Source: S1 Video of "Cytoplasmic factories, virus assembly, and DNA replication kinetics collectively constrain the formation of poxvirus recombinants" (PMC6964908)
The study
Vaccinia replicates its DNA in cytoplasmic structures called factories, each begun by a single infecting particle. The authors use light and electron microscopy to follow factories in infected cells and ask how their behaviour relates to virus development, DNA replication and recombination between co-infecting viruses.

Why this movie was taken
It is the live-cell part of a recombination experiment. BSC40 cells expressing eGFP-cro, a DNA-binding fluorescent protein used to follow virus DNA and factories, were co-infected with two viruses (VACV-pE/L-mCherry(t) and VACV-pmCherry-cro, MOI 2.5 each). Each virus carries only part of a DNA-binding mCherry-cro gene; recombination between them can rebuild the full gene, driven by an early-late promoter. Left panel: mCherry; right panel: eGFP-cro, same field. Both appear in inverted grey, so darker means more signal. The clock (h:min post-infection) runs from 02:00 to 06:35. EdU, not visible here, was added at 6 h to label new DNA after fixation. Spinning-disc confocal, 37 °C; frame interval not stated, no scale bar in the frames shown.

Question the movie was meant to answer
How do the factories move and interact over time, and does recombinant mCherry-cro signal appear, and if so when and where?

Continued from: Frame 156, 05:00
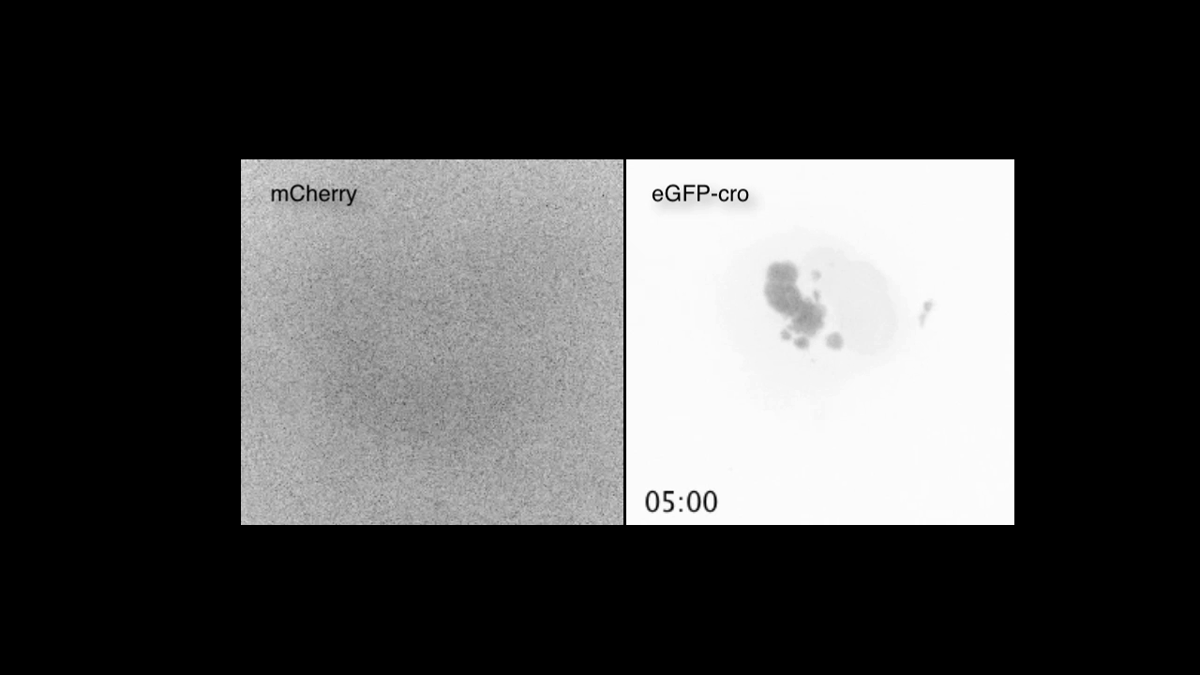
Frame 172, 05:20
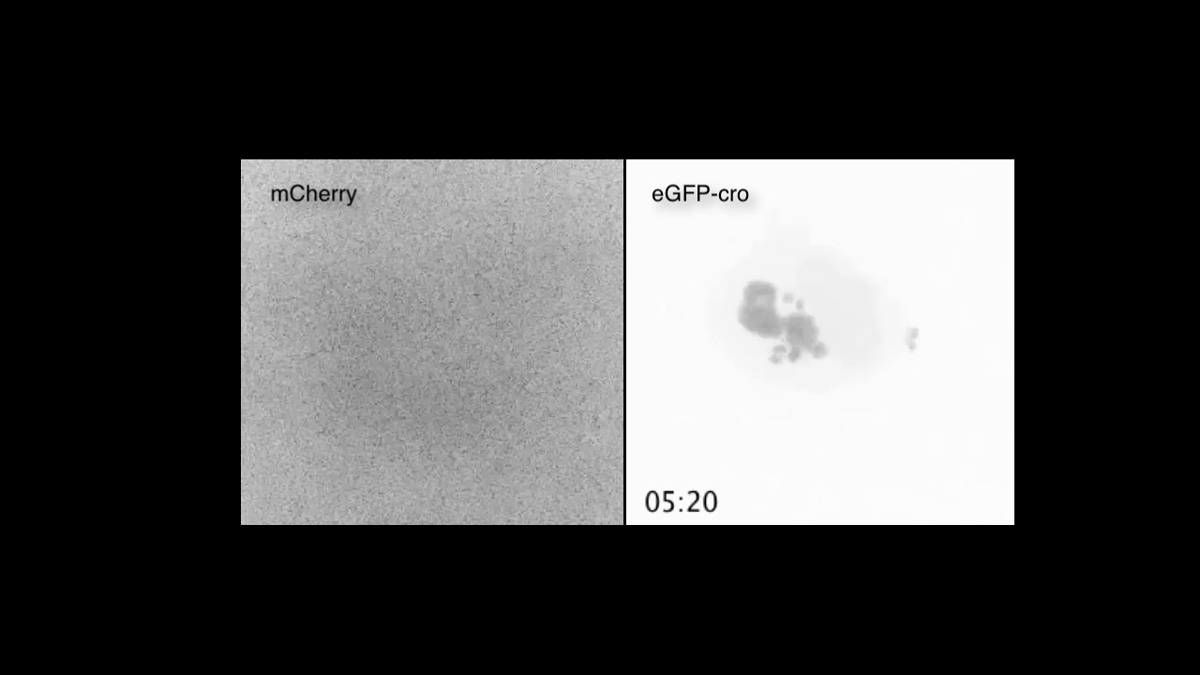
The linked viral factories are rearranging their contacts again: the lowest large factory begins to pivot away from the upper pair while gaining a smaller neighbour. Through 05:10 the three units stay joined, and by 05:20 notches cut into the lower join from both sides, although it is still broad and nearly as bright as the factories themselves. This contact, held for about an hour, has therefore not erased the boundary. The joining material could be adherent surfaces, shared membrane, overlap in projection or some exchanged DNA. Meanwhile the round site closes steadily on the lowest factory and touches it by 05:20, the docking it had not achieved at 04:40.

The uppermost unit shows a paler centre at 05:20. In other work, maturing factories form DNA-poor cavities where viral mRNA is translated, so this may be one, though two lobes curving around a gap, or image compression, could look similar.

The marginal clump still lies just beyond the cell's faint edge yet now travels with the cell, so it is probably material attached to the outside or trailing margin rather than a viral factory, unless the field drifted. mCherry over the factories stays at the marginal level of 05:00, without a recognisable pattern.

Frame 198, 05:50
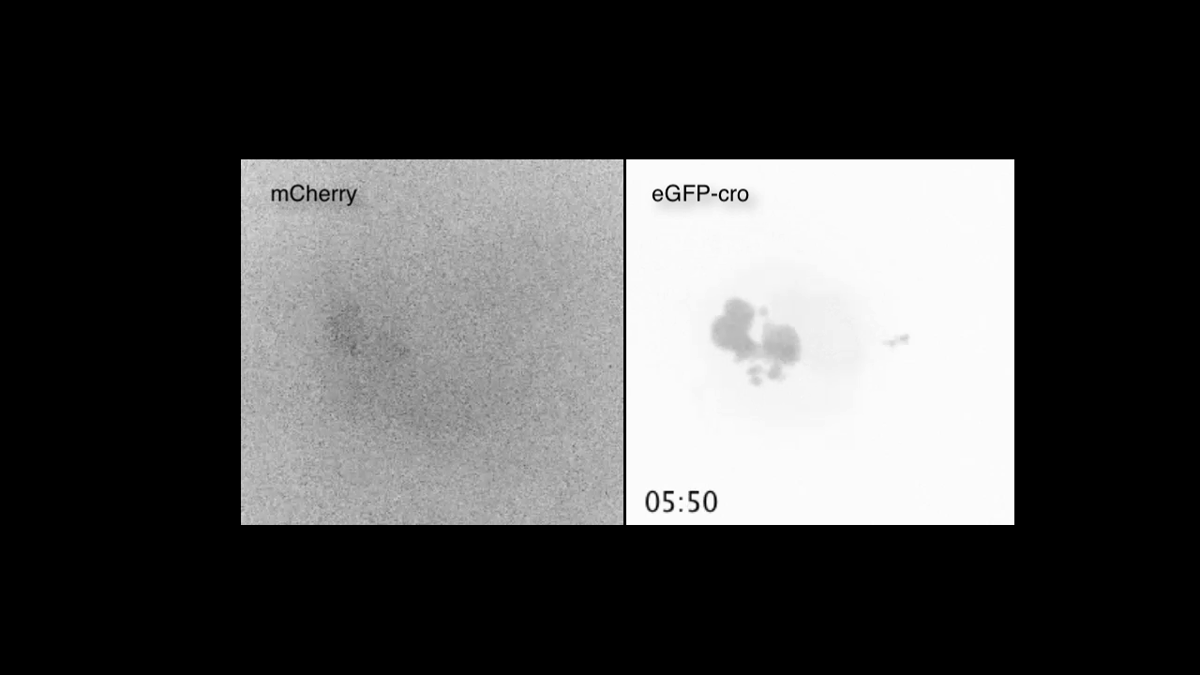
The infected cell is now probably making recombinant mCherry-cro: mCherry takes on the shape of the factories by 05:30 and roughly doubles by 05:50. It rises in step in the upper pair and in the factory nearest the nucleus, at closely similar strength per unit area, so the larger pair merely holds more of it. eGFP bleed-through is unlikely, since earlier, more intense eGFP-cro gave no such signal. Simultaneous labelling is what a shared, diffusible DNA-binding protein would give, and in other work recombinant mCherry-cro also appeared in all factories at once [PMC4985154]; it therefore does not mark where the gene was rebuilt. Because expression and mCherry maturation take time, recombination must have come before the signal, probably during earlier contacts.

Factory rearrangement continues. By 05:30 the docked round site is no longer distinct and the factory it touched is broader and squarer, suggesting absorption, or overlap. The lower join meanwhile narrows to a ragged, dimmer bridge, which is thinnest at 05:40 and thicker again by 05:50, so the peeling stalls. The upper unit's pale centre is gone by 05:30, weakening the cavity reading. Small foci below stay separate.

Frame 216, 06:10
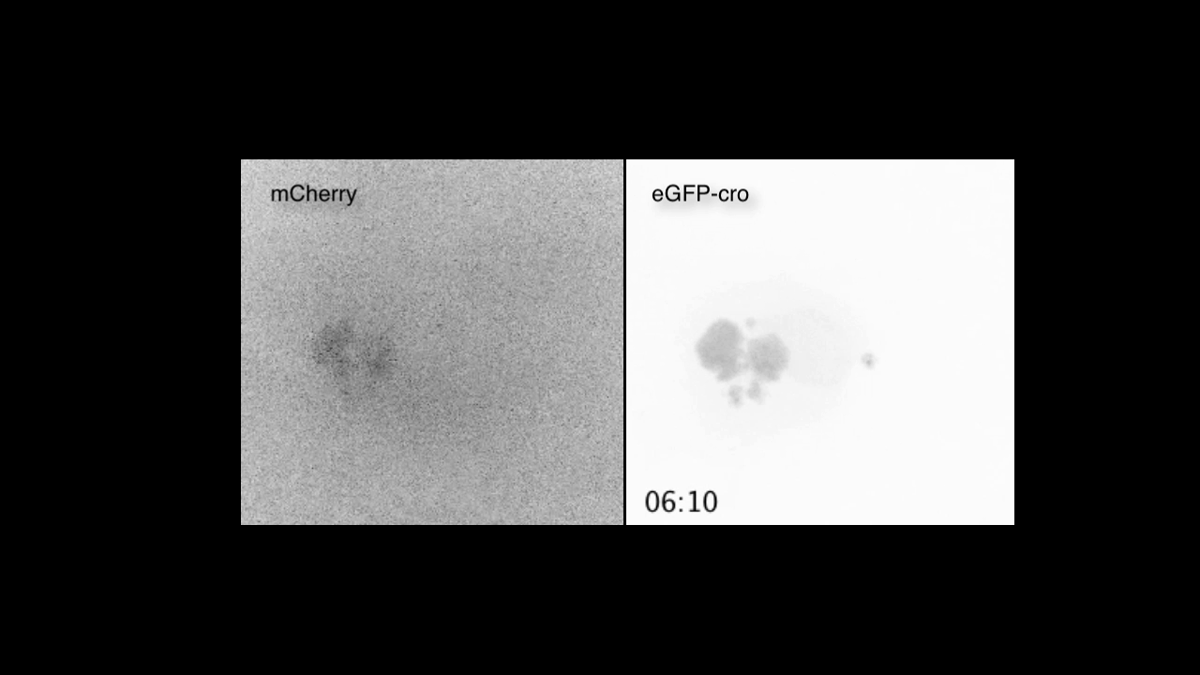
The infected cell keeps accumulating mCherry-cro, which confirms its onset. Signal over both large factories rises about 1.7-fold between 05:50 and 06:10, again in step, and by 06:10 two patches match the two large eGFP-cro bodies, with a paler gap between them. Ongoing expression and mCherry maturation probably drive the rise. Since recombinant protein made in one place can bind DNA in both factories, labelling of both does not show that each contains the rebuilt gene. The small foci below also carry weak mCherry above the surrounding cytoplasm, and the cytoplasm itself brightens slightly, as expected of a protein that diffuses before binding DNA.

The factories meanwhile shift their contact. The bridge that seemed to thicken at 05:50 gives way by 06:00 to a thin, paler seam between closely apposed bodies, and at 06:10 dim material still spans the gap, so they are neither clearly parted nor merged. The upper pair, still notched at 06:00, rounds into one broad body by 06:10. This could be coalescence or rotation into projection, but it follows the first mCherry signal and so cannot explain its origin. The small foci below remain separate.

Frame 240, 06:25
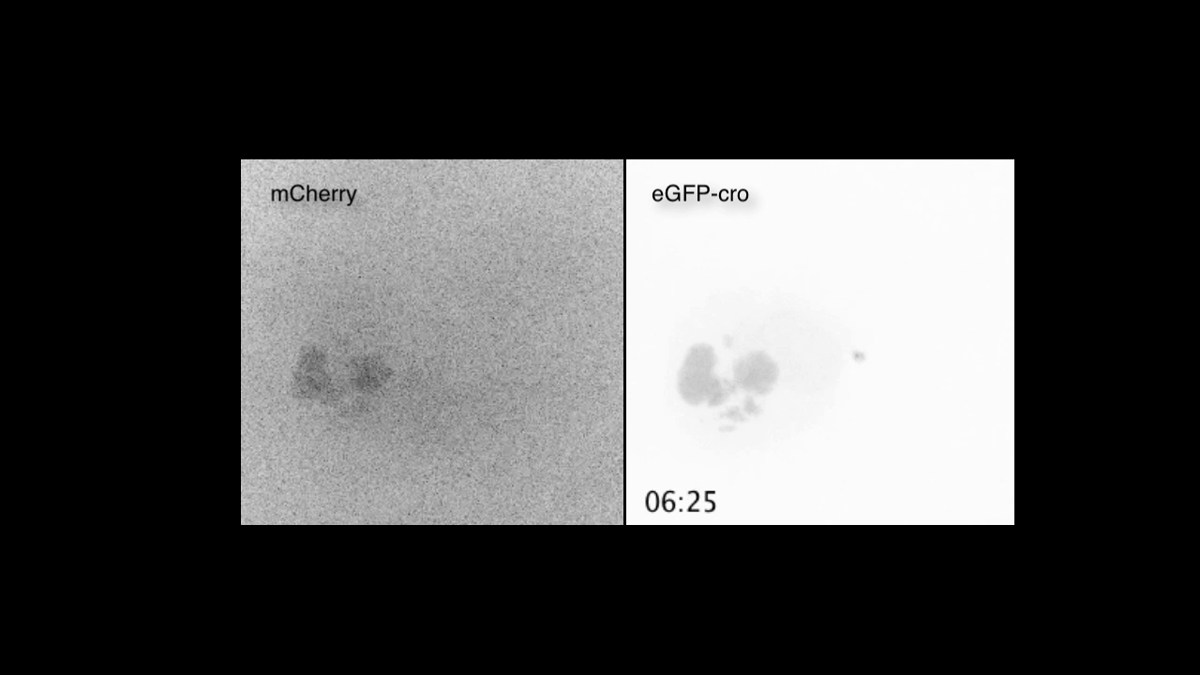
Recombinant mCherry-cro continues to load onto viral DNA, and both large factories gain it nearly in step. The larger body stays slightly stronger per unit area than the factory nearest the nucleus, as expected if a shared protein diffuses through the cell and binds whatever viral DNA it reaches; local production or different amounts of exposed DNA could explain the small difference. mCherry follows the larger body's new elongated outline and still labels the small foci below weakly.

The larger body draws out from a broad mass at 06:10 into a bean with a shallow waist by 06:20. That weakens the case for completed coalescence, though a merged soft body could also be stretched. Its lower lobe swings toward the other factory and faint material still lies between them, even as their main masses separate.

Below, the small foci spread into irregular pieces, and a thin fragment lies apart by 06:20. They may be loosening, shearing or rotating through focus. Most sites drift together, so cell reshaping probably still contributes.

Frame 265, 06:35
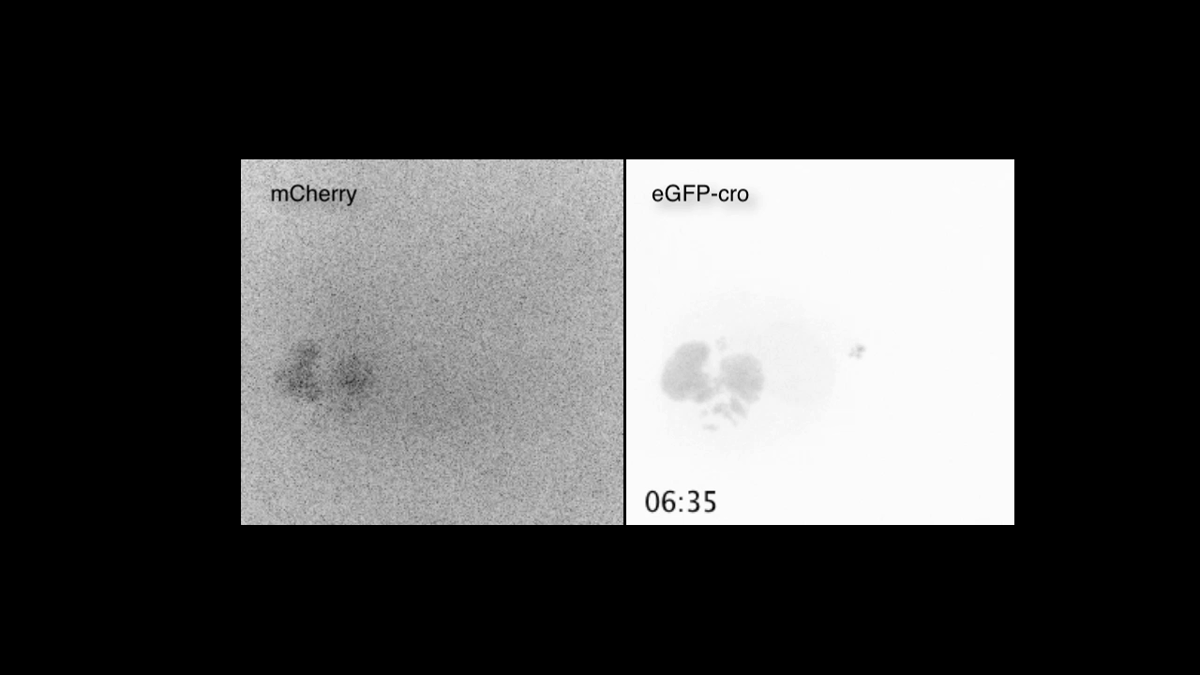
The two large factories are closing on each other again while recombinant mCherry-cro stays bound to both. The larger body broadens and curls, so the gap narrows and material at its lower end nearly bridges to its neighbour by 06:35. This reverses the separation at 06:25, yet each factory keeps its own outline. The small foci below shift around but remain in pieces, so even late, crowded sites need not be absorbed. The cluster moves together, again pointing to cell movement or reshaping, or to stage drift.

mCherry-cro still edges up, by about a tenth in ten minutes, while eGFP-cro over the same bodies fades slightly; expression or maturation therefore continues, but more slowly than before 06:10. The small foci stay weakly labelled.

Over the movie, factories touch from about 02:20, but mCherry-cro becomes recognisable only around 05:30. Slow DNA mixing across factory boundaries probably contributes to this delay, alongside the time needed for recombination, expression and maturation; the movie cannot separate these steps or show which contact rebuilt the gene.

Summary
Vaccinia genomes replicate in cytoplasmic factories, marked here by DNA-binding eGFP-cro. Co-infecting genomes must meet before recombination can rebuild mCherry-cro, which must then be expressed and mature. At 02:00 the cell holds two intense bodies and many small foci beside an indented nucleus. These sites enlarge from the start while the nucleus pales. The large pair touches by about 02:20, and sites then repeatedly dock, pivot and separate as the cell reshapes. From 03:30 to 05:40 the factories' outlines roughly triple while their summed eGFP-cro hardly changes, so they pale mainly because similar label is spread over more or looser DNA. Three large units join by 04:30 but keep notches between them. By 05:20 the lowest touches a smaller neighbour, probably absorbing it by 05:30, as its join to the others narrows to a bridge. mCherry takes the factories' shape by 05:30, is convincing by 05:50 and rises in step over both large factories. At 06:35 these bodies nearly touch, each with its own outline, while small fragments persist nearby. Membrane barriers or stiff, crowded DNA could explain such incomplete mixing.

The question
The movie answers partly. Factory behaviour is clear: contacts are frequent, often reversible, and often leave visible boundaries (02:30, 03:50, 04:40, 05:20). Shared cell movement carries many sites together. True fusion is unproven, because projection and rotation can mimic it.

Recombinant signal does appear: a marginal excess from 05:00 that cannot be called, a recognisable pattern at 05:30, and a steady rise to 06:35, slower after 06:10. It therefore emerges about three hours after the first large contact. It appears in both large factories together and at similar strength, as other work also found [PMC4985154], so the movie cannot show when or where recombination occurred; expression and maturation delay the signal and the protein can diffuse between factories. It shows one cell, and neither parental genome is marked.

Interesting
1. The factories move from one side of the nucleus to the other between 02:00 and 05:50 while the cell shifts the same way. This could reflect virus-induced motility, known from other work, with factories gathering ahead of the nucleus. The repositioning is clear; migration is less certain because the stage may drift. Track fixed landmarks, centrosomes and microtubules, and disrupt motility.

2. Nuclear eGFP-cro halves between 02:00 and 03:10 while factories enlarge and the whole-cell signal does not fall, so viral DNA probably draws the protein from chromatin; flattening of the nucleus may add. Afterwards the whole-cell signal itself falls by about half, which points to bleaching or host shutoff as well. Confidence is good for the early shift, low for the later cause. Compare uninfected and replication-blocked cells under identical illumination, and use photoactivatable cro to follow exchange.

3. Small foci remain beside large factories to the end without clear growth or absorption, yet they take up weak mCherry-cro, so shared protein probably reaches their DNA. They may be stalled genomes, membrane-isolated sites or fragments shed by larger factories. Confidence is low, since individual foci cannot be followed throughout. Combine faster volumetric imaging with EdU, genome-specific FISH and correlative electron microscopy.

